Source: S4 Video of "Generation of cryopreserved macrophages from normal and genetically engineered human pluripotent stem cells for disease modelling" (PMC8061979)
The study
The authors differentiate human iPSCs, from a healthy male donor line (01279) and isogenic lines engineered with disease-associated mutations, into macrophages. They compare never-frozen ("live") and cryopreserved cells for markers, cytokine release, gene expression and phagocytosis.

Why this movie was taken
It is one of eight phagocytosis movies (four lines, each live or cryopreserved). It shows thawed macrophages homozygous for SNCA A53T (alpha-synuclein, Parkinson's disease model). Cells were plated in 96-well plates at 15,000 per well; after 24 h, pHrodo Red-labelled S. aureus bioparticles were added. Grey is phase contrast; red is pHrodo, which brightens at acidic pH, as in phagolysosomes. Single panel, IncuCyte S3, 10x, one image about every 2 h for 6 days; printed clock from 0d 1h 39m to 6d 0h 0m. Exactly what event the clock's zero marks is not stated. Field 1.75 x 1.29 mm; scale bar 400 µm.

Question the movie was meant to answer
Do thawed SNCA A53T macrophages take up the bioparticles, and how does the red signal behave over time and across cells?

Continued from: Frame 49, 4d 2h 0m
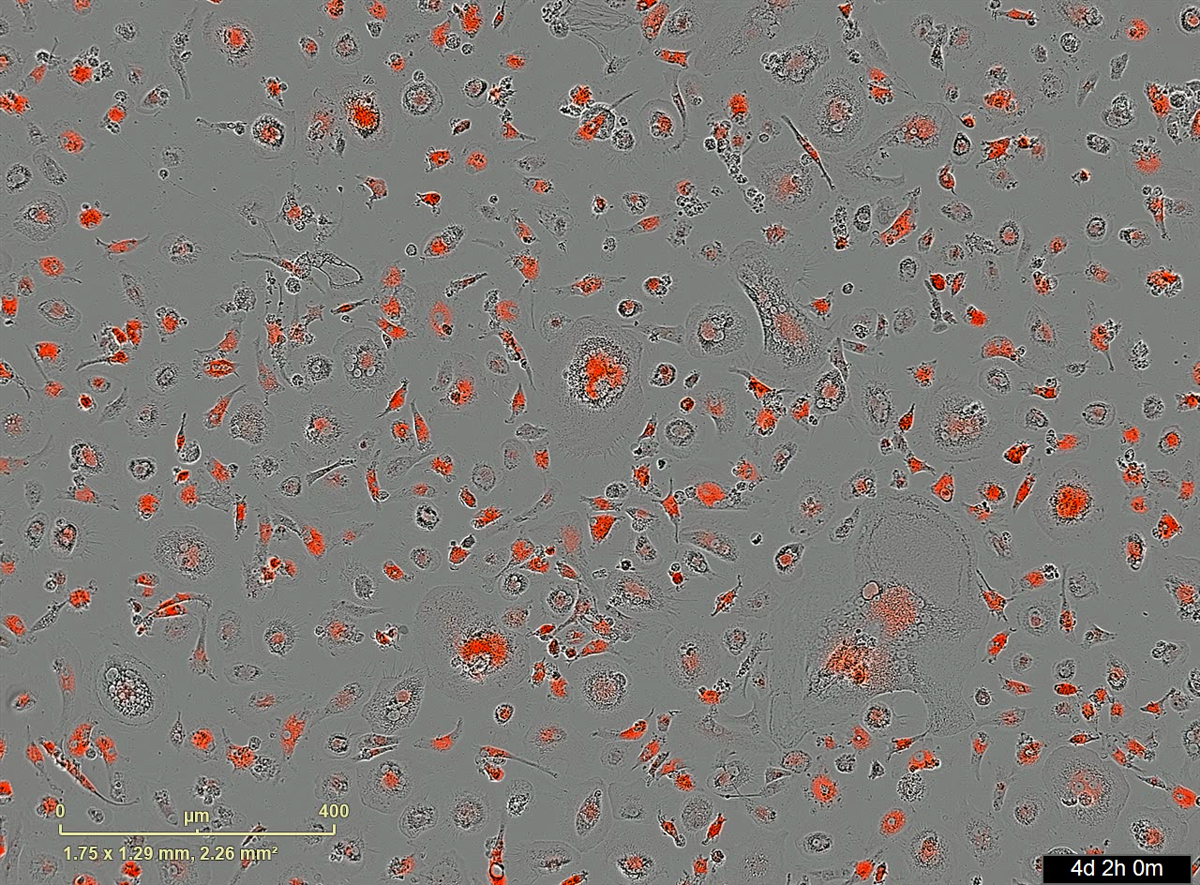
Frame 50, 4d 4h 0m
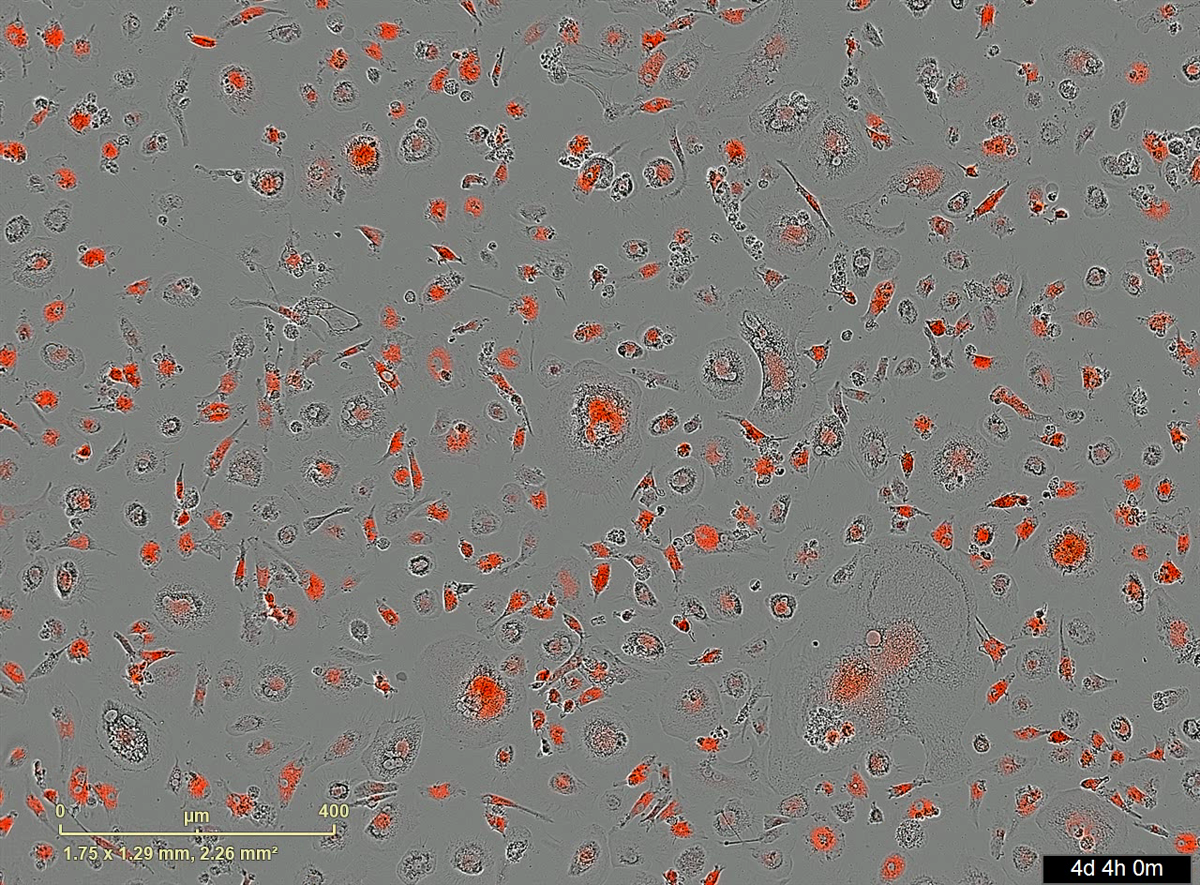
The right-hand giant macrophage sorts its acidified cargo away from its lower vacuole cluster again. At 4d 2h the denser pHrodo mass was mixed with that cluster. By 4d 4h it lies farther inside the sheet, almost touching the diffuse upper mass, while the cluster forms a compact, mostly pHrodo-poor group behind it. Motors probably carry the two sets differently, although moving nuclei could displace one of them. Two small bright bodies remain within the cluster and did not follow the main cargo; one may be the small body that entered earlier. The large vacuole beside the upper mass is rounder and stays pHrodo-positive, so it behaves as an acidic compartment, unlike most vacuoles in the cluster.

The lower giant gathers its arch of cargo into a broad mass on one side of its vacuoles, within two hours, while its lamella stays spread. The central giant's core remains notched around vacuoles. Above it, the longer vacuolated macrophage bends into a crescent and comes close to its rounder neighbour again, so their separation was brief, with no fusion seen. Smaller cells remain loaded, without clear population-wide change over these two hours.

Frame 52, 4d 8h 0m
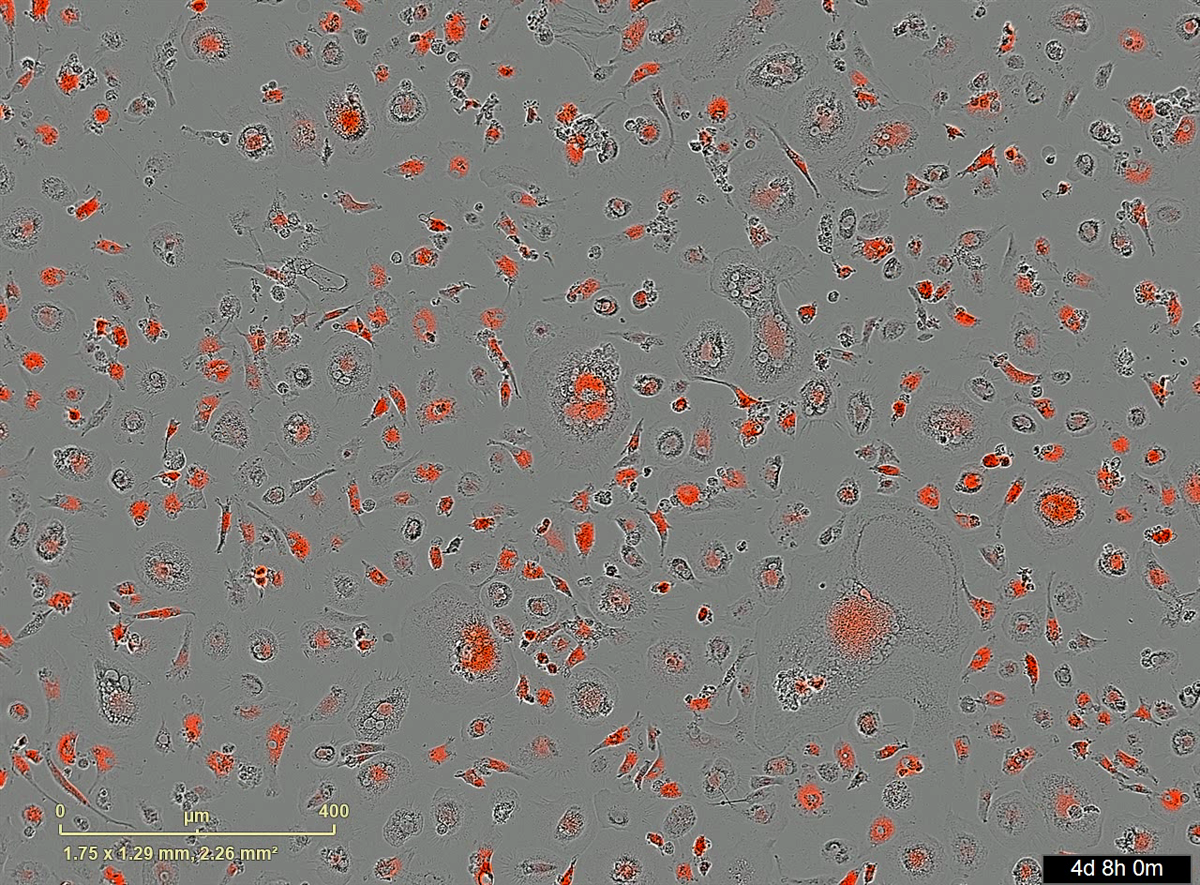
The right-hand giant macrophage pools its main acidified cargo again. The two nearly touching pHrodo masses of 4d 4h become one broad mass by 4d 6h and round up by 4d 8h, fitting phagolysosomes converging on a shared microtubule centre or group of nuclei. At the same time the large pHrodo-positive vacuole collapses to a bright slit against the pool, with denser signal than before, as if it is losing fluid and concentrating its contents. The vacuole cluster stays behind, so cargo and cluster are now farther apart. A few compact bright bodies remain in that cluster without joining the pool. If they come from the small bright body, it has not been dispersed into the general cargo, and whether it lies inside the giant remains open.

The central giant does the reverse: its notched core becomes lobed by 4d 6h, then two stacked masses with small vacuoles between them. The lower giant's cargo and vacuoles intermix more. Above, the crescent-shaped macrophage straightens, with vacuoles at one end and its modest pHrodo load at the other, and spreads a thin lamella around the vacuolated end. Smaller cells stay loaded, without clear population-wide change over these four hours.

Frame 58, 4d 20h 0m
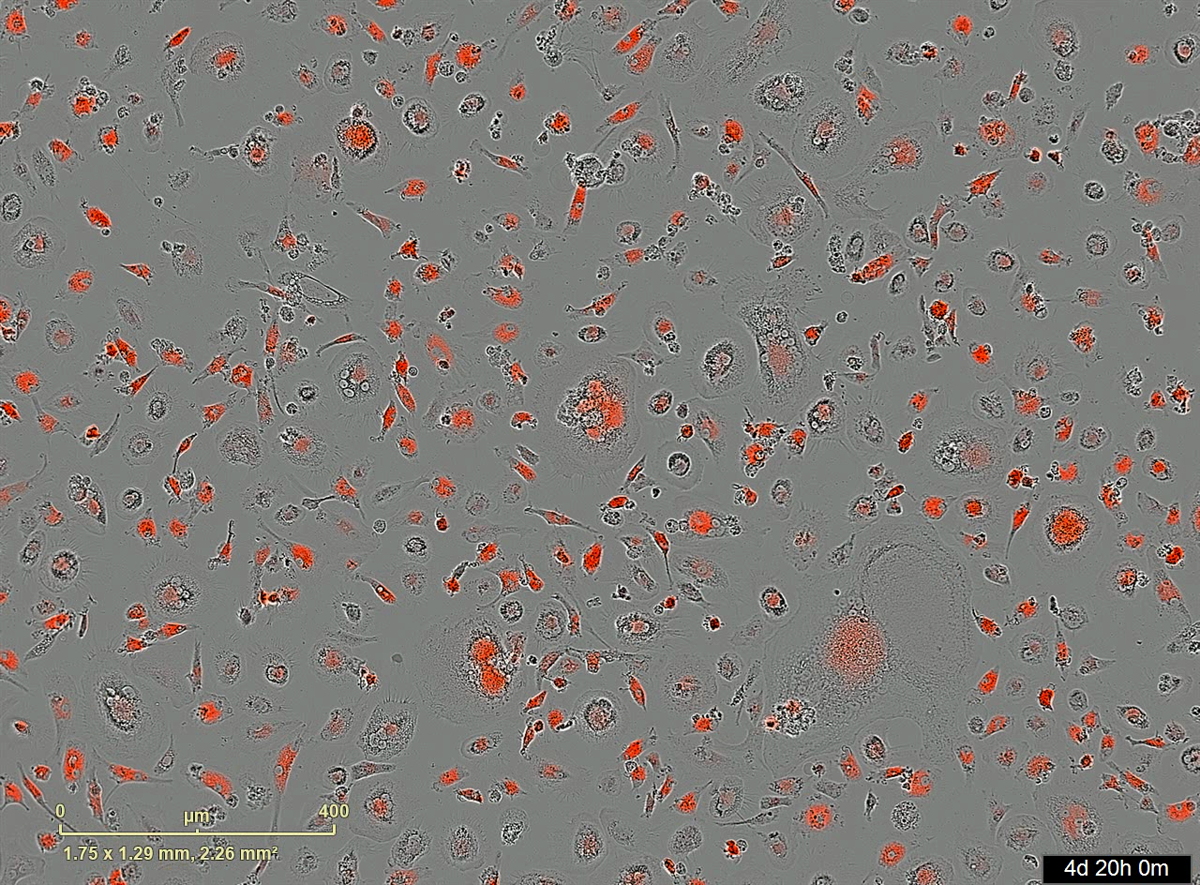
The giant macrophages keep turning cargo and vacuoles around each other, while the right-hand giant holds its pool. In the lower giant, the pHrodo mass beside its vacuoles at 4d 8h moves beneath them and lies crosswise by 4d 14h, then bends into two joined lobes from 4d 18h. By 4d 20h the vacuoles flank the opposite side. Rotation of the nuclei or microtubule array would probably move both compartments this way, although separate motor transport could too.

The central giant's two masses rejoin and end as a curved band, with vacuoles gathered opposite. A medium-sized granular macrophage near the right-hand giant also separates vacuoles from acidified cargo, so this sorting is not limited to giants.

The right-hand giant's broad pool persists with nearly steady signal, apart from its vacuole cluster. The bright slit left by its large vacuole is still there at 4d 10h and gone by 4d 14h, so its contents probably joined the pool or were released. The cluster keeps a bright pHrodo body inside it, and from 4d 12h a small rounded, loaded body lies against its outer edge and shifts around it through 4d 20h, perhaps a small macrophage or fragment. Smaller cells remain motile and unevenly loaded, with little further change in the field's total.

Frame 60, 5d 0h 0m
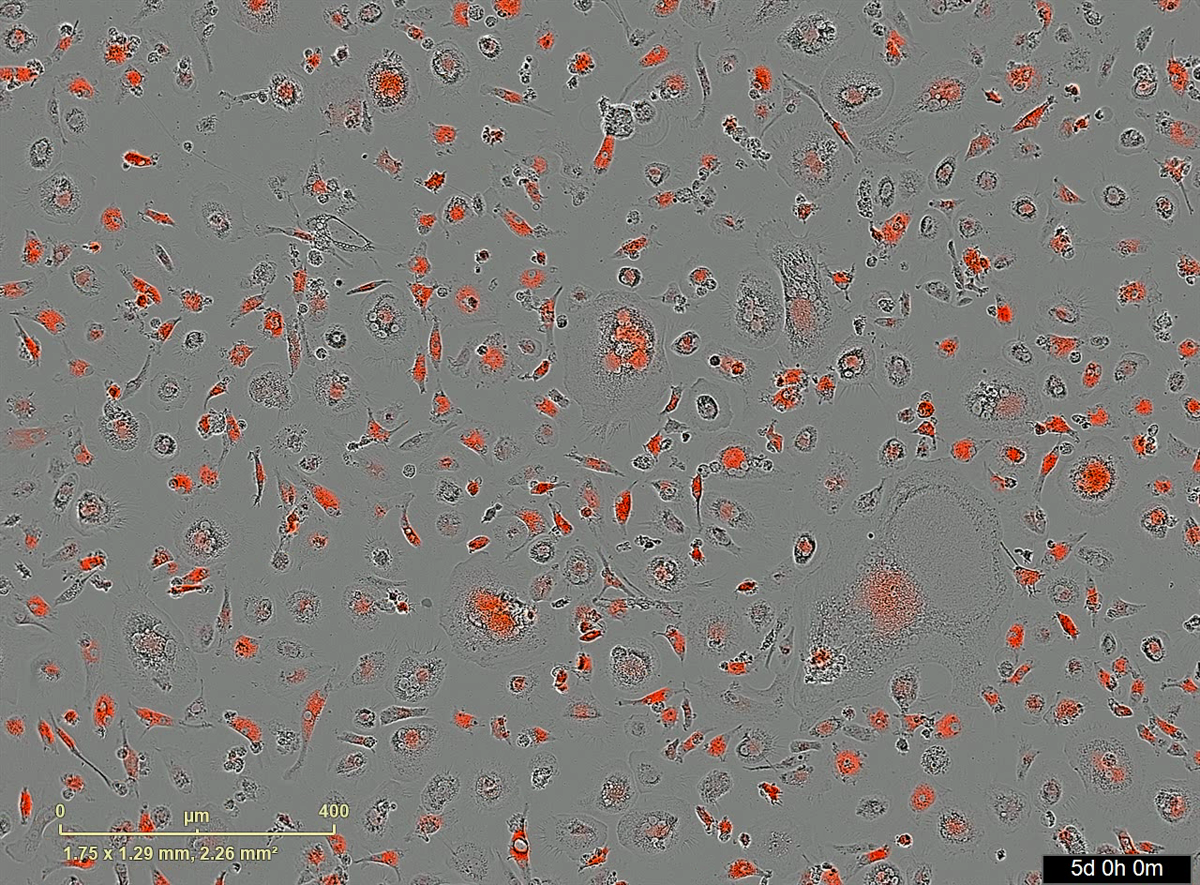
The right-hand giant macrophage stays beside a vacuole cluster that keeps its own acidified cargo: a bright pHrodo patch sits in the middle of the cluster at 4d 22h and 5d 0h, and the small loaded body at its edge is no longer separate. That body may have moved over or into the cluster, or left. The cluster is sharply outlined, strongly phase-bright and about the size of a neighbouring vacuolated macrophage, so it may be a separate cell lying on or in the giant rather than one of its compartments. The main pool stays broad, diffuse and separate, so the two loads have not mixed.

The central giant breaks its curved band into several lobes by 5d 0h, with small vacuoles now between them rather than gathered opposite. The lower giant's two lobes stand apart at 4d 22h, then tilt and rejoin as its lamella spreads more visibly around them. Shifting microtubules or nuclei would probably explain both.

Above the central giant, the rounder vacuolated macrophage flattens by 4d 22h and presses against its elongated neighbour by 5d 0h. A border still separates them, so this is contact, not evident fusion. Smaller cells remain unevenly loaded at five days; many keep acidified cargo, but the field's summed pHrodo is now about 30% below its plateau.

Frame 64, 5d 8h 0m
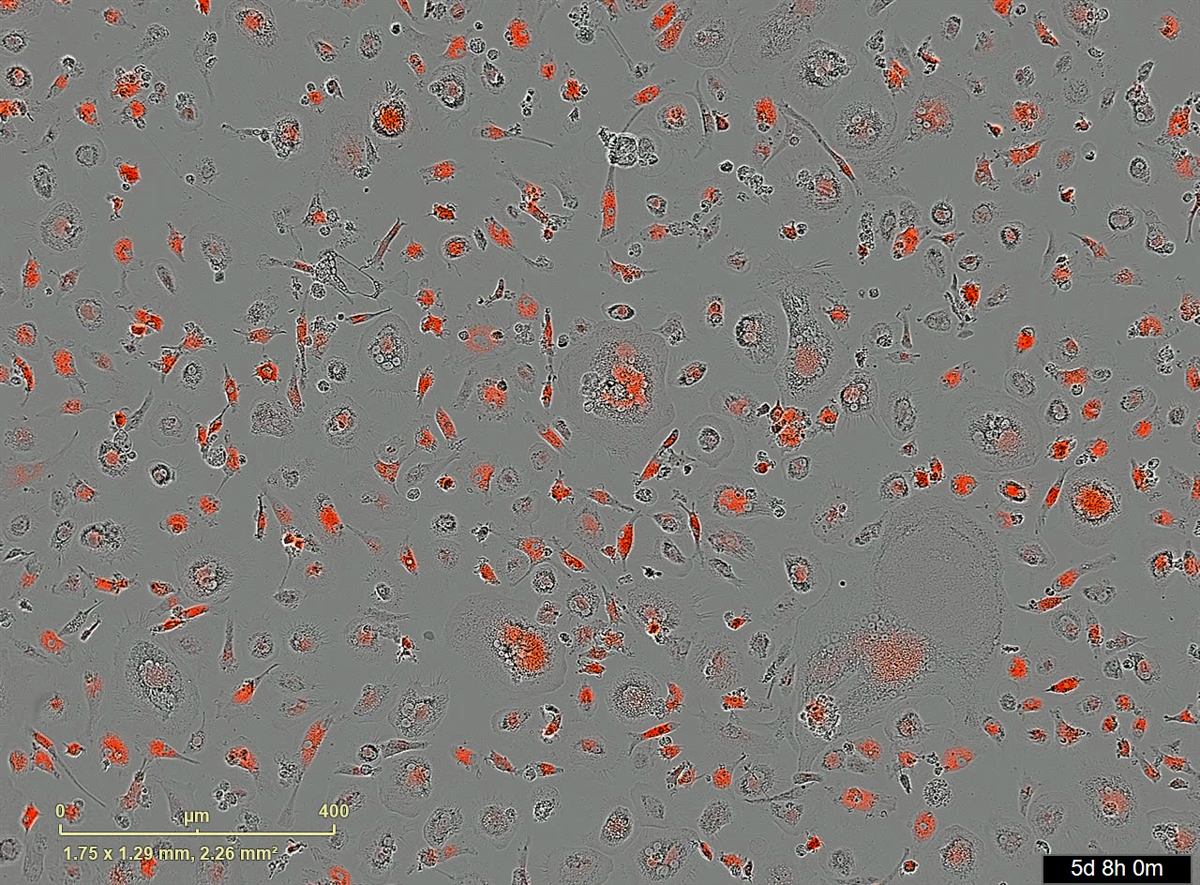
The lower giant macrophage swings its vacuoles around its acidified cargo. Its two pHrodo lobes become one oval by 5d 2h, while the vacuoles travel from one flank, past one end by 5d 4h, to the opposite flank by 5d 6h. By 5d 8h the cargo arches over them and a broad lamella spreads on the far side. This stepwise circling fits rotation of a shared nuclear and microtubule core, which now seems likelier here than independent motor transport.

The central giant sorts itself again: its cargo rings vacuoles through 5d 4h, then gathers on one side by 5d 8h, with vacuoles opposite.

The right-hand giant's pool stretches crosswise, with a paler granular arm toward the vacuole cluster, but they do not merge. The cluster stays compact and sharply bordered, with its own bright pHrodo patches in every frame, and now resembles a single vacuolated macrophage with a central load; it may be an attached cell rather than part of the giant.

Above, the elongated and rounder macrophages remain separate, so their contact still has not led to fusion. Smaller cells stay motile and loaded, while the population's signal keeps drifting slowly down.

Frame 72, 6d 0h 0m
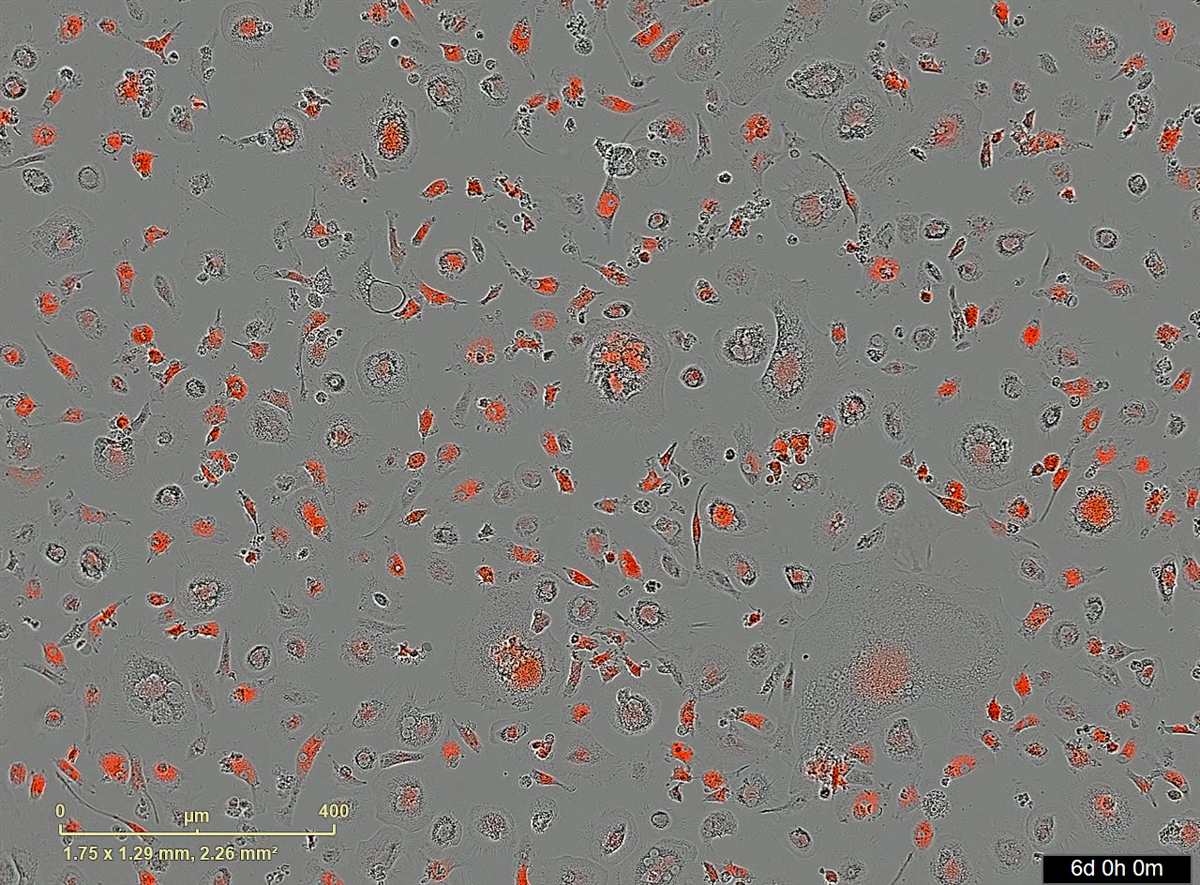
The giant macrophages end the record still rearranging acidified cargo, but with much less of it. The right-hand giant draws in its granular arm, so by 5d 14h its pool is rounder and more central; its summed pHrodo is now only about a fifth of its first-day maximum, too large a fall for spreading alone. Its domed upper lamella loses its outline: fine strands, probably retraction fibres, radiate there at 5d 14h to 5d 16h, the edge is a concave arc at 5d 18h, and a lower margin with strands beyond it remains at 6d. The cluster, bright with pHrodo from 5d 12h on, shifts to the sheet's lower edge, where small loaded macrophages crowd around it. It is probably at least partly an attached cell or cells rather than a compartment of the giant.

The central giant's cargo elongates through 5d 18h, then breaks into patches among large vacuoles by 6d. The lower giant re-forms two lobes at 5d 22h, then a main mass beside its vacuoles.

Uptake is clear and many cells still hold signal at six days, but the field's total has fallen by well over a third from its plateau, without a comparable loss of cells. Degradation, dye loss or export, and bleaching could contribute; without isogenic controls in this field, none can be attributed to A53T.

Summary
These thawed macrophages engulf S. aureus bioparticles, and V-ATPase then acidifies the phagosomes, so pHrodo reports internalised cargo in acidic compartments. Uptake was already well under way at 0d 1h 39m. Summed pHrodo then rose by about 70% to a plateau from about 14h to 2d, while scattered puncta gathered into denser central masses, consistent with phagosome maturation and inward transport, probably by dynein. From about 2d the signal declined slowly, to roughly 37% below the plateau at 6d, although cell number changed little. The giants lost more than the rest: the largest kept only about a fifth of its maximum, too large a fall for dilution alone. Throughout, small macrophages crawled and changed shape while loaded, and giants repeatedly split, pooled and re-sorted their cargo. The largest divided its load into two main masses by 1d 4h to 1d 8h, pooled most of it by 2d 20h, split it by 3d 20h and re-pooled it by 4d 8h. No arrangement was final, which suggests shifting microtubule centres or nuclei; in other macrophages late phagosomes do move in both directions along microtubules (PMC11130734).

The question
Yes: the thawed SNCA A53T macrophages take up and acidify bioparticles. Bright signal fills many cells at 0d 1h 39m, with dim specks between them. Signal rises, plateaus and then falls, and loading varies widely between neighbours throughout. The onset of uptake is not captured, and the rise cannot be divided between new uptake and further acidification. The decline could reflect degradation, dye loss or export, bleaching, or uptake no longer keeping pace. It is not special to A53T: in the companion movies, thawed healthy-line macrophages fall to about 40% of their peak and live A53T cells to about 70%, while live healthy-line cells keep gaining signal to 6d. With one field each and unknown display scaling, these do not measure an effect of A53T or freezing. In another iPSC-macrophage study, SNCA triplication but not A53T reduced phagocytosis (PMC5567139).

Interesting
1. Giants may be syncytia that grow by incorporation. The largest exchanges cargo between distant poles, moving one group about 130 µm in roughly 8 h. The lower giant is touched by a granular, pHrodo-poor neighbour at 1d 8h, which is no longer outside it by 1d 12h and leaves a vacuole patch within its outline. Moderately sure of shared cytoplasm; fusion, engulfment and overlap are not separated. Test with nuclear and membrane dyes, two-colour mixed cultures, live tubulin labelling, and nocodazole or dynein inhibition.

2. Many vacuoles are pHrodo-poor and segregate from cargo, but not all. A vacuole about 30 µm across appears at the largest giant's pool at 3d 20h, brightens several-fold while shrinking to a slit by 4d 6h to 4d 8h, and is gone by 4d 14h, as if it acidified, lost fluid or received cargo and then emptied. The sharply outlined cluster on the same giant keeps its own signal and may be an attached cell. Test with fluorescent dextran, LAMP1, a ratiometric pH sensor and lipid dyes.

3. The plateau begins by about 14h while specks between cells are still plentiful; they thin mainly after about 1d 14h. So simple exhaustion of particles may not end the rise: uptake could saturate or be balanced by signal loss. Low confidence, because specks may be debris. Test with cell-free wells, particle washout, a second-colour later pulse and cytochalasin D.

